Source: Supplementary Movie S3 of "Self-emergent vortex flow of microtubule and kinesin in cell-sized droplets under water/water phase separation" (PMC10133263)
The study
The authors mix two water-soluble polymers, dextran and polyethylene glycol, which separate into dextran-rich droplets in a polyethylene glycol-rich liquid. They add microtubules, an engineered four-headed kinesin (KIF5B head, Eg5 tail) that can cross-link microtubules, and ATP, and study how these behave in the droplets. It is a cell-free system; no living cells are present.

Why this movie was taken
It follows one droplet with ATP present, to examine the droplet as a whole as well as its contents. Kinesin 42 nM, microtubules 1.8 µM, ATP 10 mM, room temperature. Droplets are semi-spherical and touch the glass below. Three panels show the same field by confocal microscopy: left, transmitted light (grey), showing droplet outlines; middle, microtubules labelled with ATTO647N (red); right, kinesin fused to eGFP (green). Other droplets lie around the main one. The printed clock runs from 00:00 to 13:59, apparently minutes:seconds (units not printed). Scale bar 50 µm.

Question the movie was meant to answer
Over time, what happens to the droplet's position and shape, and to the distribution of microtubules and kinesin in it?

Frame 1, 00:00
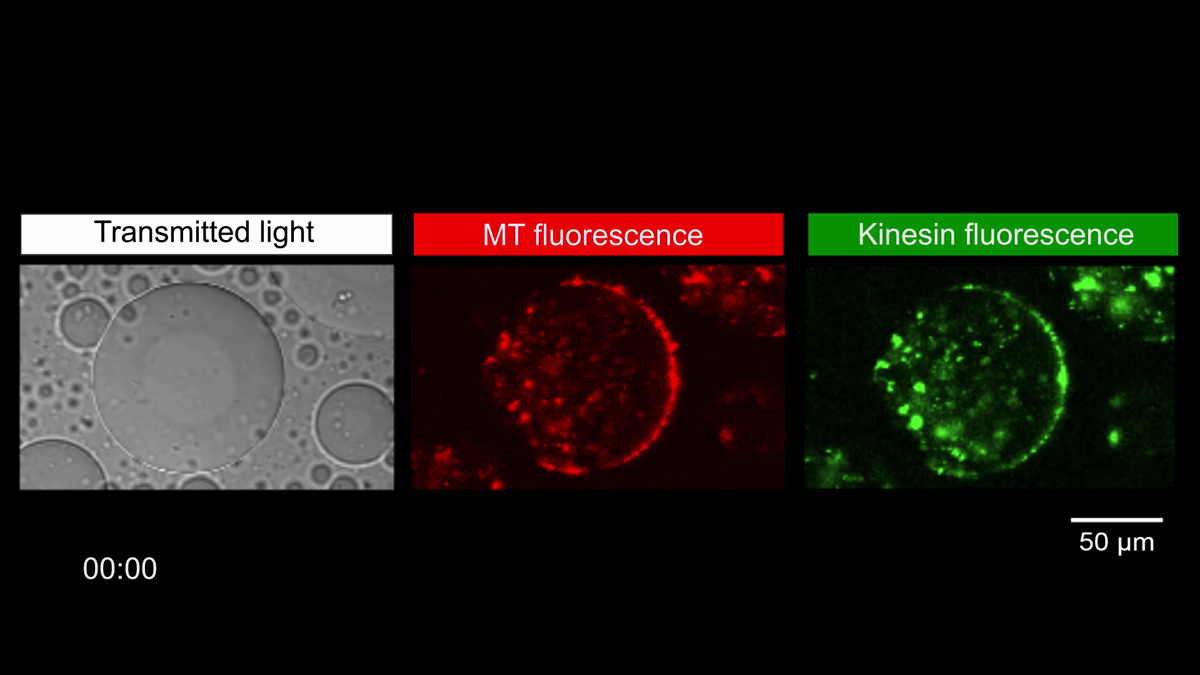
Dextran and polyethylene glycol have separated into a cell-free compartment: a dextran-rich droplet about 100 µm across, resting on glass in polyethylene glycol-rich liquid. Microtubules and kinesin are held mainly in the dextran phase, as the dark liquid just outside the droplet shows. The engineered motor carries KIF5B heads at both ends of an Eg5-type tetramer, so it can grip two microtubules at once. In other active microtubule systems, such motors spend ATP walking toward plus ends, sliding antiparallel filaments apart and gathering others into bundles or asters. The experiment asks whether this internal work rearranges the filaments, and whether it also deforms or moves the droplet, which interfacial tension tends to keep round.

The system is already unevenly organised. Microtubules and kinesin share a beaded arc along the interface on one flank, while separate clumps crowd the interior and the opposite edge. Their matching patterns suggest that motors are bound to microtubules in cross-linked assemblies. The arc probably reflects bundles adsorbed at, or pressed against, the boundary, but a single frame cannot tell motor-driven accumulation from passive adsorption or flow. The transmitted-light outline remains smooth and nearly circular, so any force on the interface is not yet visibly deforming it.

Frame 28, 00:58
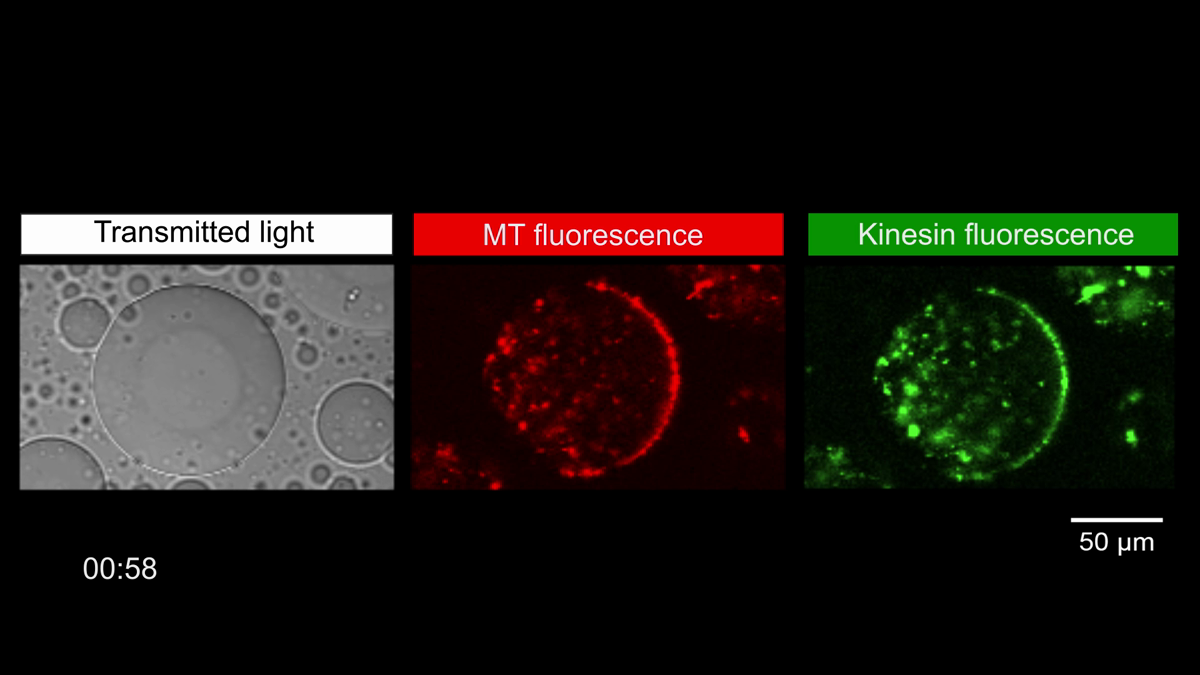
The droplet is already circulating: motor–microtubule assemblies on its rim converge on the arc while those in its middle drift away from it. Within a minute a kinesin clump on the upper rim, well separated from the arc, advances about 9 µm, a microtubule patch at the upper end about 10 µm and a patch at the lower edge about 14 µm, while central puncta retreat at roughly 0.15 µm/s. Microtubules and kinesin move together, so cross-linked assemblies are being carried as units. Motors pulling along the interface could drag the rim inward and push a return flow through the interior; flow imposed on the interface from outside would look similar. The arc itself becomes smoother and more continuous, and its brightest kinesin node shrinks into the band.

Inside, a string of kinesin puncta near the arc shortens progressively, as expected if motors are pulling a linked bundle together, though tilting out of focus would look similar. In a neighbouring droplet, a kinesin-rich clump stretches and changes shape, so the activity is not confined to this compartment. The main droplet stays nearly circular and drifts only about 1 µm sideways, so any internal forces are too weak or too balanced to overcome interfacial tension.

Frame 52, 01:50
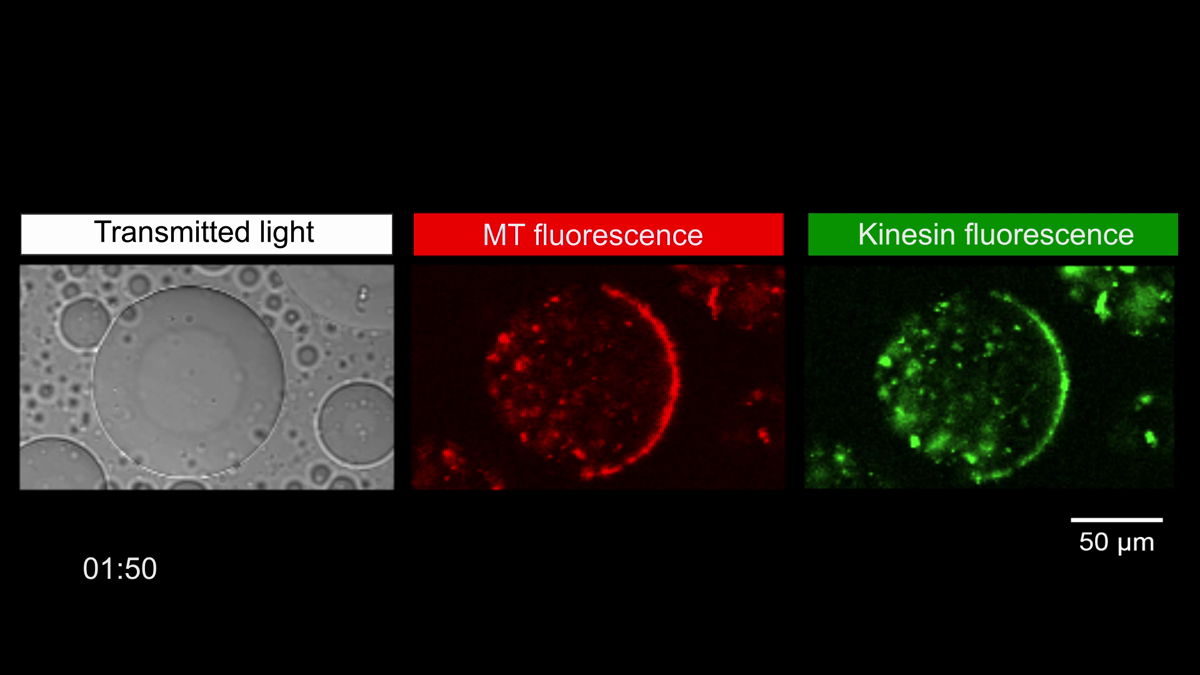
The interfacial band is being gathered from both sides as rim material keeps converging on it. The arc's upper end and the microtubule patch at the lower edge each travel about 11 µm along the rim, and the patch closes a dim gap and becomes continuous with the arc. Kinesin follows the same pattern. Because the two ends converge, rotation of the whole band is ruled out. But contraction of the arc alone is not enough either: a separate clump farther back on the upper rim advances just as far, and puncta in the middle retreat from the arc at about 0.16 µm/s. The whole interface is moving toward the arc, with return flow inside, and the band compacts where that motion slows. Cross-linking motors may still be shortening the network as well.

Some large clumps on the opposite flank become smaller or more diffuse; they may be dispersing, or leaving the optical section. In the neighbouring droplets, one kinesin-rich clump turns gradually and another travels roughly 10 µm, although its droplet hardly moves. The main droplet stays nearly circular but drifts about another 1 µm sideways, at right angles to the line through the band, so this shift is not propulsion toward the arc.

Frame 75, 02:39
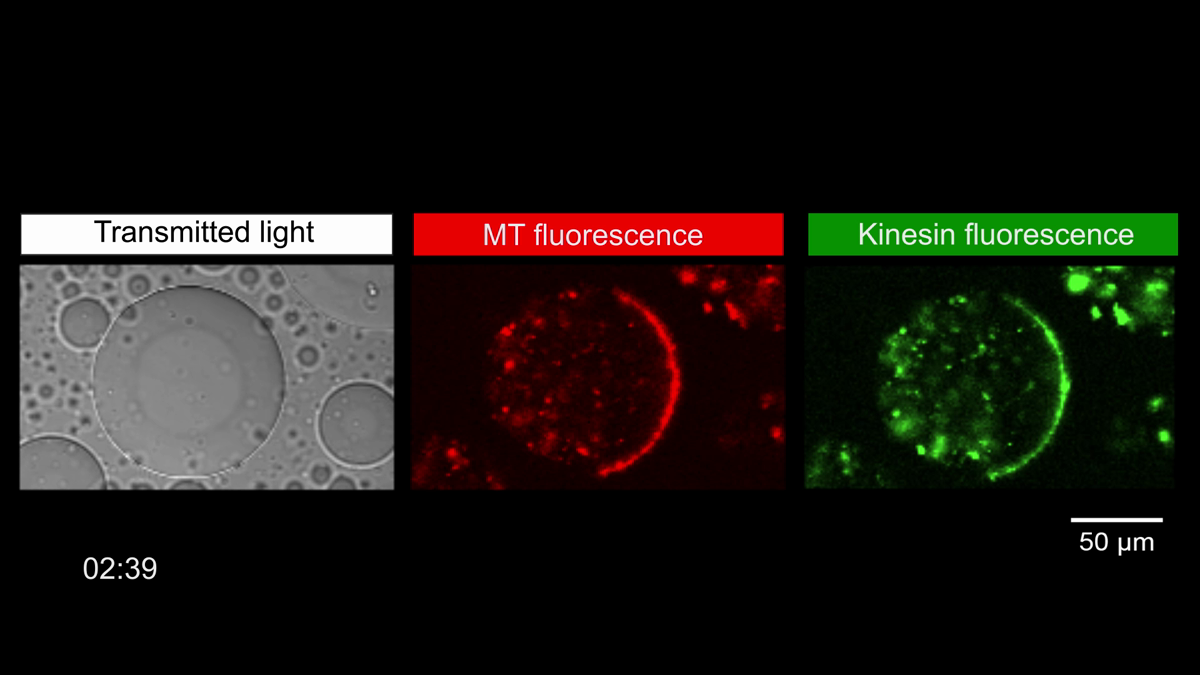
The interfacial motor–microtubule band keeps shortening as the rim flow carries its two ends inward. Microtubules and kinesin withdraw together, the upper end by about 6 µm and the lower by about 9 µm in 49 seconds, while the brightest kinesin node near the arc's middle stays put. Clumps beyond the band move the same way: one on the upper rim advances about 12 µm and one on the lower rear flank about 7 µm, both heading for the arc, while central puncta retreat by some 8 µm. Speed therefore falls from about 0.2 µm/s on the open rim to nearly zero at the node, which is where arriving bundles would be compressed. In other microtubule–motor mixtures, global contraction or extensile flow can follow, depending on filament and bundling-agent concentrations (PMC9835929), so contraction of a cross-linked surface network could be producing this pattern. Flow pushing on the band would fit equally well.

The droplet neither visibly deforms nor moves. In the large neighbour, an elongated clump turns and becomes more compact as it travels about 13 µm, and several aggregates drift in broadly the same direction, one brightening as it probably enters focus. Their shared drift suggests a fluid flow there too, although this alone does not show that motors drive it.

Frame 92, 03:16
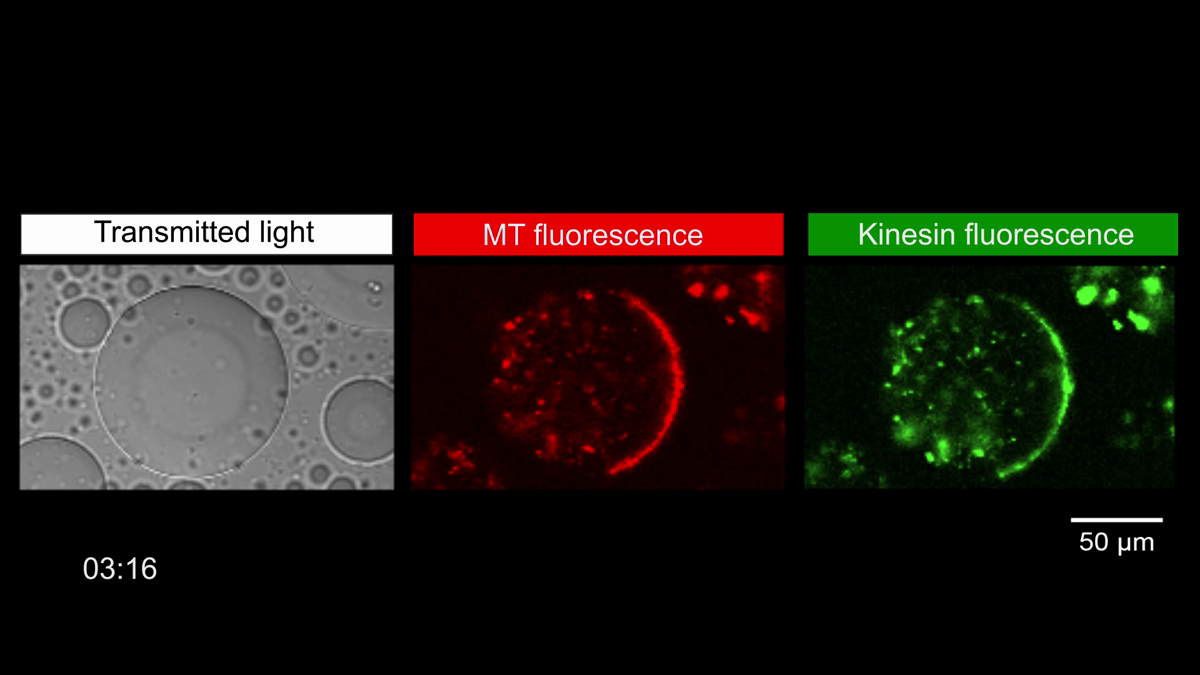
The droplet now creeps toward its arc-bearing side. Its outline moves about 1.5 µm that way, a gradual shift of roughly 0.04 µm/s, and the arc rides with it. Several small droplets on the rear side stay put, so stage drift is unlikely. A faint inner ring in transmitted light, probably where the droplet meets the glass, moves with the outline and widens from about 60 to 63 µm. The droplet therefore seems to be shifting its footprint and spreading slightly, rather than tilting, while interfacial tension keeps the outline round.

The interior does not follow: central puncta retreat from the arc by about 6 µm, while rim clumps advance 5–7 µm toward it, so the circulation runs on inside the moving droplet. The band's ends retreat only 3–4 µm, and its central kinesin node moves with the rim.

The droplet on the arc side steps about 3 µm the same way, farther than the main one, and kinesin clumps in the large neighbour drift some 5–15 µm. Internal flows driven by motors could be dragging droplets, but a shared stream or hydrodynamic coupling between droplets would look similar, and no ATP-free control is shown here.

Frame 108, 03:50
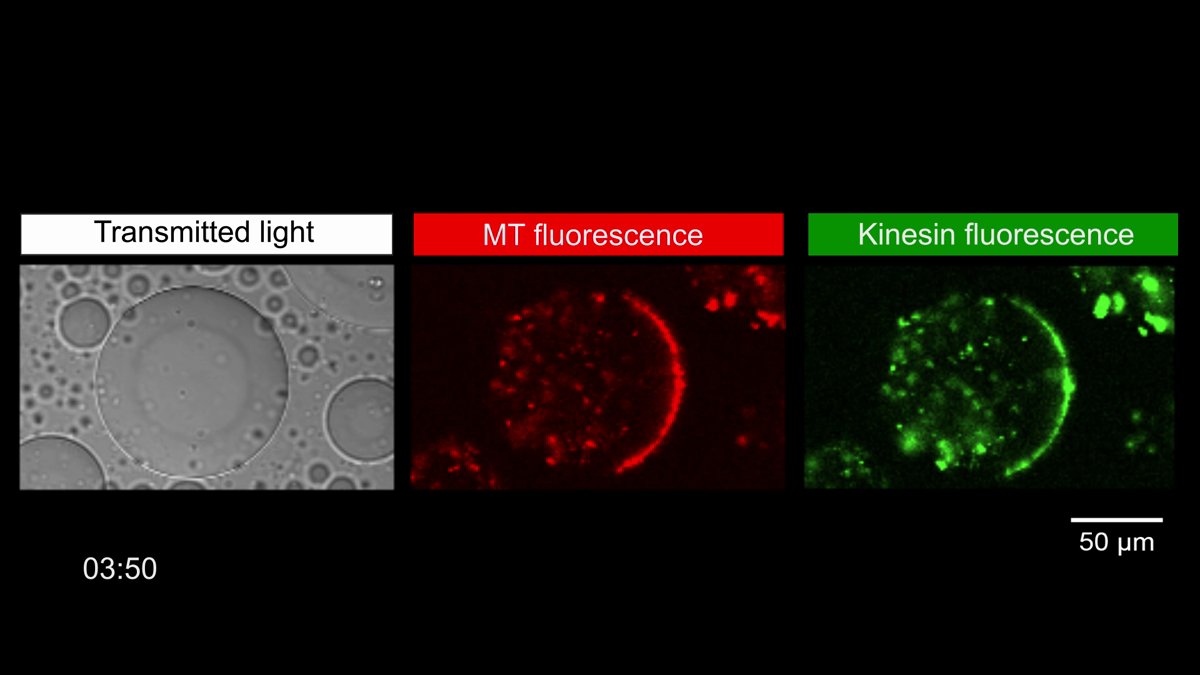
The droplet pauses while the flow inside it continues. Its outline advances by less than 0.5 µm and stays round, so the earlier creep was not sustained at that rate and could have been a brief slip at the glass. Yet a kinesin clump on the upper rim advances about 9 µm toward the band and one on the lower rim about 6 µm, and central puncta retreat at about 0.16 µm/s. Internal circulation therefore does not translate directly into propulsion, probably because contact with the glass resists it.

The interfacial band keeps shortening slowly. Its lower end withdraws by roughly 3–4 µm in both microtubules and kinesin; the faint upper end also retreats, although its dimness makes the distance uncertain. The central kinesin node stays in place. Some clumps on the opposite flank lose brightness, by dispersing or leaving focus, while others move on along the rim toward the band.

In the large neighbouring droplet, kinesin clumps near its interface travel about 10 µm in the same direction, roughly 0.3 µm/s, and one turns as it goes. A clump deeper inside hardly moves. This uneven motion points to internal shear or circulation rather than transport of the whole droplet. Motors may contribute, but passive flow remains possible.

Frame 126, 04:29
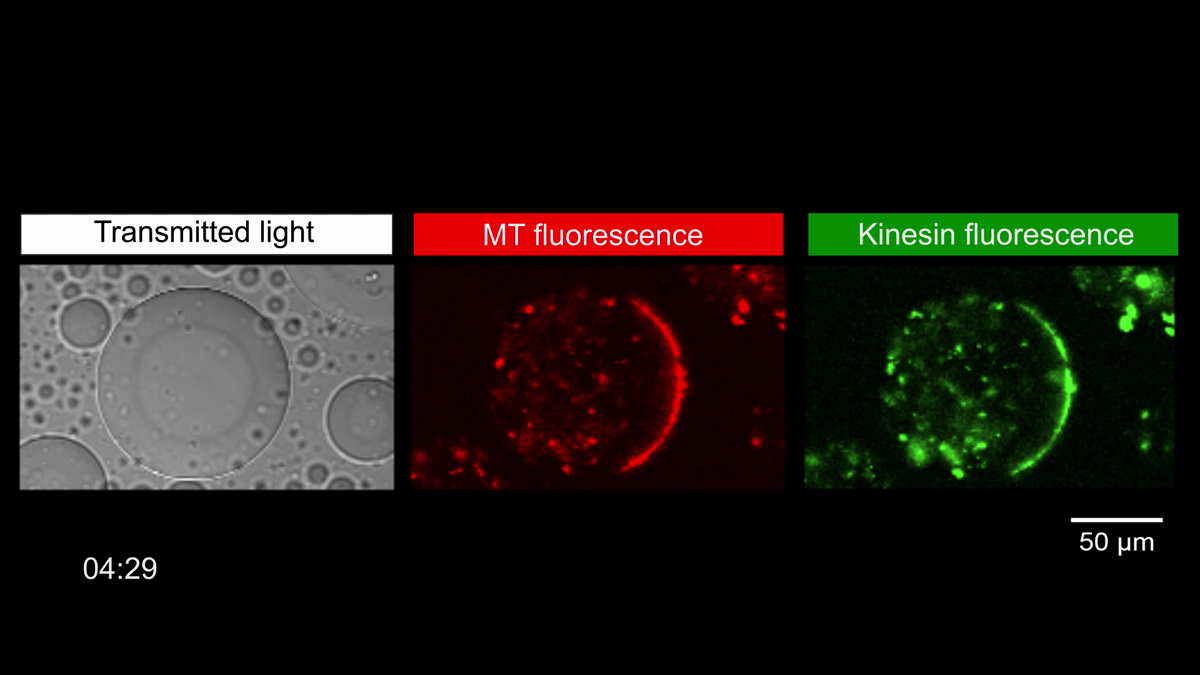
The rim flow brings outlying assemblies up to the interfacial band, and a weak point appears within it. A kinesin clump on the upper rim closes to within a few micrometres of the band's upper end, and one on the lower rim advances about 9 µm, while central puncta retreat at nearly 0.2 µm/s. Material at the rim and in the middle is thus still moving in opposite directions.

Just above the central kinesin node, a dim notch in the kinesin signal deepens; the microtubule signal also thins there. The notch does not widen, so bundles have probably thinned or slid apart locally rather than the band breaking in two, and a local tilt out of focus is possible. After allowing for droplet motion, both ends retreat only about 2–3 µm.

The round droplet creeps again, by about 1 µm, partly toward the arc-bearing side, so its movement looks intermittent; the probable contact ring on the glass widens by about 2 µm at the same time. In the large neighbour, two kinesin clumps travel about 8 and 17 µm and swing from side by side to end to end. This combined translation and turning fits sheared internal flow, though whether motors drive it remains unproven.

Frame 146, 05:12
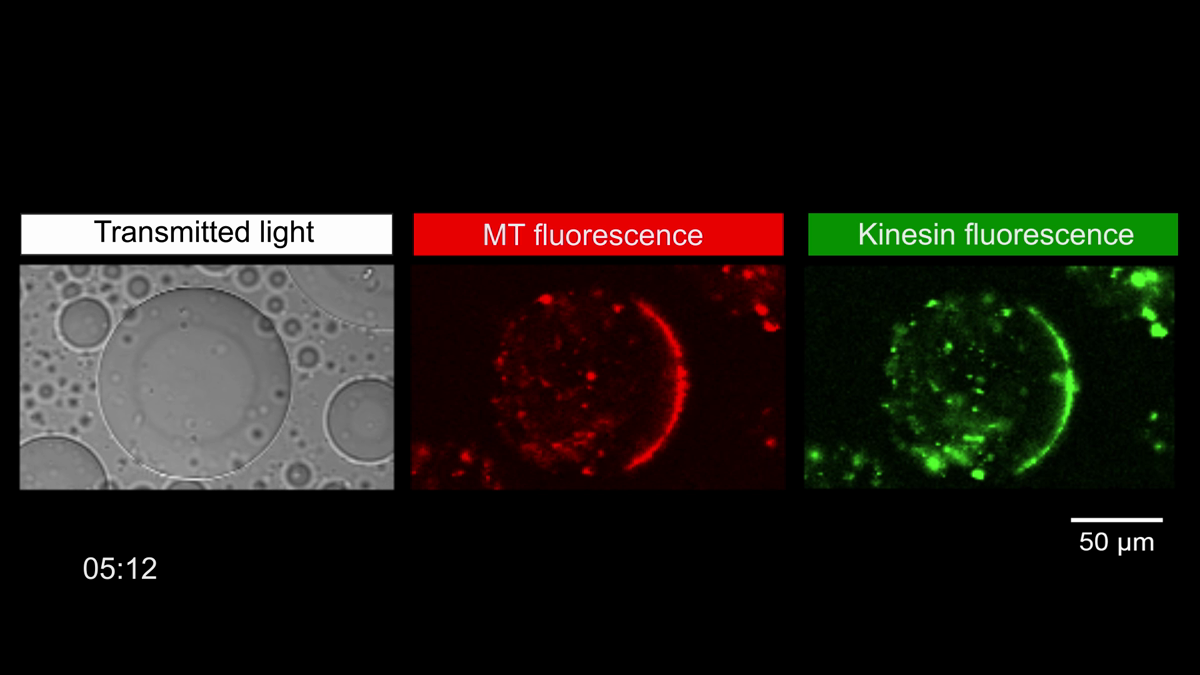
The droplet's rim and its middle keep moving in opposite directions while the droplet itself stays round and almost in place. Kinesin clumps along both the upper and lower rim travel about 10–12 µm toward the arc-bearing side, whereas puncta near the centre, including a bright microtubule-rich one, retreat from it by about 8 µm. The outline shifts by less than 1 µm. In the lower interior, microtubule and kinesin puncta become short streaks, perhaps bundles aligning where the two streams shear past each other, or moving during the scan.

The band's two ends draw in only a few micrometres, and its notch persists without widening. Because material arrives along both flanks, converging flow could be compacting the band as well as, or instead of, motors shortening it.

In the large neighbour, the clump at the interface moves nearly 20 µm, its deeper partner about half as far, and a still deeper clump drifts a few micrometres back. This gradient resembles the main droplet's pattern, with forward flow concentrated near the boundary. The shared direction suggests a common or coupled cause, which remains unknown.

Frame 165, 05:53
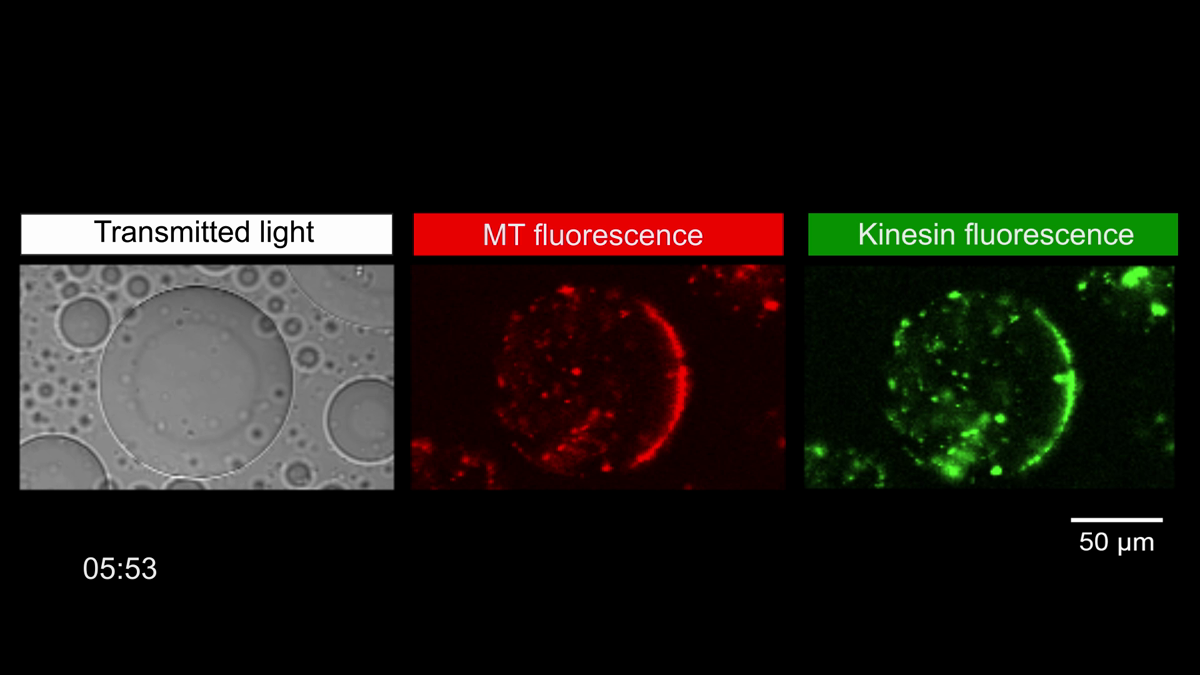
The droplet's fluid keeps recirculating: material at the rim travels toward the microtubule–kinesin band while material in the middle returns the other way. Clumps on the upper and lower rim advance by about 10 µm, but a bright microtubule punctum near the centre drifts steadily about 8 µm away from the band, and nearby kinesin puncta follow.

The pattern probably reflects stress along the interface, with return flow inside. Motors pulling there could supply it, but so could liquid streaming past the droplet, sweeping adsorbed bundles into a cap on the downstream side. The round outline creeps only about 1 µm the same way.

The band's ends draw in another 2–3 µm. Its notch becomes clearer in the microtubules, although the segments hardly separate, and the kinesin projecting inward below it sharpens. In the lower interior, hazy kinesin condenses into a bright punctum, or comes into focus.

